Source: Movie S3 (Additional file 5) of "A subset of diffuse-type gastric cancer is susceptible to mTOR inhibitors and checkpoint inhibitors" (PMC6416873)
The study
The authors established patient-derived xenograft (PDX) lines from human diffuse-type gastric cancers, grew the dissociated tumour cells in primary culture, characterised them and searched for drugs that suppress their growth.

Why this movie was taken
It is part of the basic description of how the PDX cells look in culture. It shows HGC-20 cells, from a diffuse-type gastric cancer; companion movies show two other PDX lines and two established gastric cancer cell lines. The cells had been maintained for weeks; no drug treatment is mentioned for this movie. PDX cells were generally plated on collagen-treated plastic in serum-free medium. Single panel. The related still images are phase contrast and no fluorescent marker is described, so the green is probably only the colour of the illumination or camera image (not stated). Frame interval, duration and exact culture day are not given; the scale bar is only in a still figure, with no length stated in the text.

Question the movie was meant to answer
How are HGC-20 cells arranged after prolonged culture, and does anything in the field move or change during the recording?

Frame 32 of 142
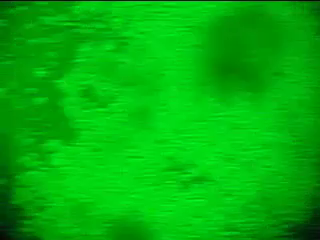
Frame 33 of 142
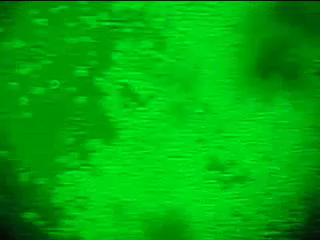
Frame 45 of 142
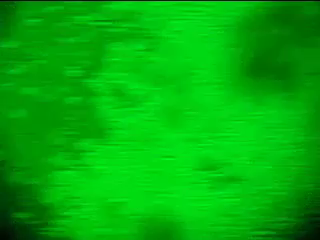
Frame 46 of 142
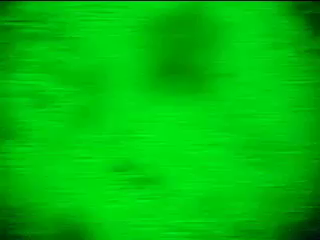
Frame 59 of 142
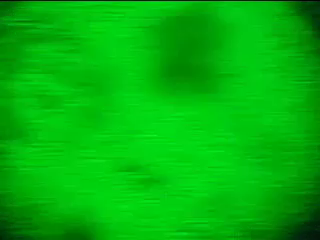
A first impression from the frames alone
A soft, frond-like mass is rooted in the HGC-20 sheet and free above. Seen in frames: after most dish stops (clearest at frames 49-57 and 107-122) the upper part of the mass leans one way and then the other by up to about half a round cell's width. The darker lower core and the focused sheet cells around it hardly move, and the mass survives every move in place. Established knowledge: diffuse-type gastric cancers often have weakened E-cadherin adhesion, so a coherent multicellular structure standing in the medium is not the simplest expectation. Inference: cells, perhaps with matrix or mucus, cohere into a flexible attached structure. This would fit the kelp-like structures named in companion captions. A fluid-lifted flap of sheet or a non-cellular mucus clump is still possible.

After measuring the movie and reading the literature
Swaying tumour-cell clump anchored at one end
In one weeks-old stomach cancer culture, a dark clump stays still at one end while its other end sways after the dish is moved; it is the kind of "kelp-like structure" the authors themselves named and filmed.

The movie shows a packed, focused layer of HGC-20 cells with a large dark blurred mass over it, while the operator pushes the dish to and fro. Is the mass held at one end and free at the other?

For this one mass, yes. After registering each frame to the sheet, the upper part moved more than the lower dark core in 6 of 6 stops. At frames 48-57 it moved up to 2.4 px, against 0.46 px for the core and 0.16 px for nearby sheet; at 77-90 the values were 1.3, 0.24 and 0.29 px. Imposed shifts of 1-2 px were recovered in each region, so the core's stillness is not blindness. Two stops, with the mass at the dark right edge, are less reliable. Using the Fig. 1k bar, 2.4 px is roughly 11 um (estimate).

Tests that limit the claim: movement fell by more than half within the stop in 4 of 6 stops, not in the other two. The first offset trailed the pan in sign in 6 of 6, but stood clear of the core's own offset in only 3, and much of the sway ran across the pan axis. Passive movement by disturbed medium is still the best reading, because the motion dies to 0.08 px per step in the long final rest, but it is inferred. Depth was not recorded, so "rooted below, free above" is also inferred.

The sheet is not uniformly firm: a patch near its left edge sways 0.8-1.4 px, and a second mass also moves. A folded, partly lifted sheet is therefore as plausible as an upright frond.

In companion movies, masses sway above background clearly in 2 of 4 (HGC-3, MKN45), weakly in NUGC-4, and not separably in HGC-18. A still base was not clearly found in any of the four; the large HGC-3 mass moves throughout. No movie without such structures was supplied.

The source paper owns the finding. It captions this file as kelp-like structures in HGC-20, isolates RNA from them, and places their cells in the easily detached fraction, whose PD-L1 enrichment it plots in Fig. 7c. The expected lack of adhesion does not apply: HGC-20 expresses E-cadherin, and HGC-3, nearly without it, also forms the structures. Mucus alone is unlikely, though this mass was never stained.

The nearest other paper opened, PMC3756075, describes compact attached spheres from intestinal-type tumours. What remains new is a sway measurement in a single mass, which makes the kelp image quantitative without changing the biology.

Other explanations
1. Fluid-lifted flap or fold of the sheet rather than an upright outgrowth: not excluded, about 45% as the detailed geometry. For: a neighbouring sheet patch and the MKN45 sheet edge also sway. Against: much darker than one sheet layer. It may be the same thing as a KLS, so it overlaps the main explanation.
2. Acellular mucus, matrix or debris: about 7%. Against: RNA was isolated from KLSs. This mass was not stained.
3. Freely floating clump or bubble: under 3%. Against: the core returns to within about 1 px of its sheet site after pans of up to about 200 px.
4. Camera shake, focus, illumination or compression: under 5%. Against: same-frame lower-core and sheet regions move 0.1-0.5 px. Caution: blurred frames and vignette weaken stops 35-43 and 62-73, and the fit at 49 is poorer (R2 0.93).
5. Active cell motility: under 2%. Against: the motion follows dish moves and falls to 0.08 px per step in the long final rest.

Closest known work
PMC6416873 (source, opened): the same structure and same movie, named by the authors. Left as new: only the sway measurement in one mass.
PMC3756075 (opened; nearest other paper): intestinal-type PDX cells form spheres attached to collagen, and HGC-2 spheres grow on a flat cell layer for weeks. Same: multicellular masses attached to matrix or layer. Differs: compact spheres, no sway in passages read.
PMC8124513 (search only): adherent cancer lines shed viable floating cells; here the mass stays attached.
PMC10690596 (search only): fluid-filled domes in confluent epithelium; here the mass is dark and sways at one end.

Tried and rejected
Repeated frames: none; jumps at 91 and 136 look like compression refreshes and were not used as motion. Drift and parallax: handled by sheet registration. Vignette: right-edge stops flagged. My earlier wording that the top "trails the pan and rebounds" was narrowed after the per-stop direction test: sign agrees 6 of 6, clear of the core in 3 of 6, with much motion across the pan. Repeat of the fixed base in companions: tested by tiles, not clearly found in any of 4. A contour picture failed from a code error and was redone. Whole-field change maps were noisy in places, so regions were tracked. Searches found nothing closer than the source.

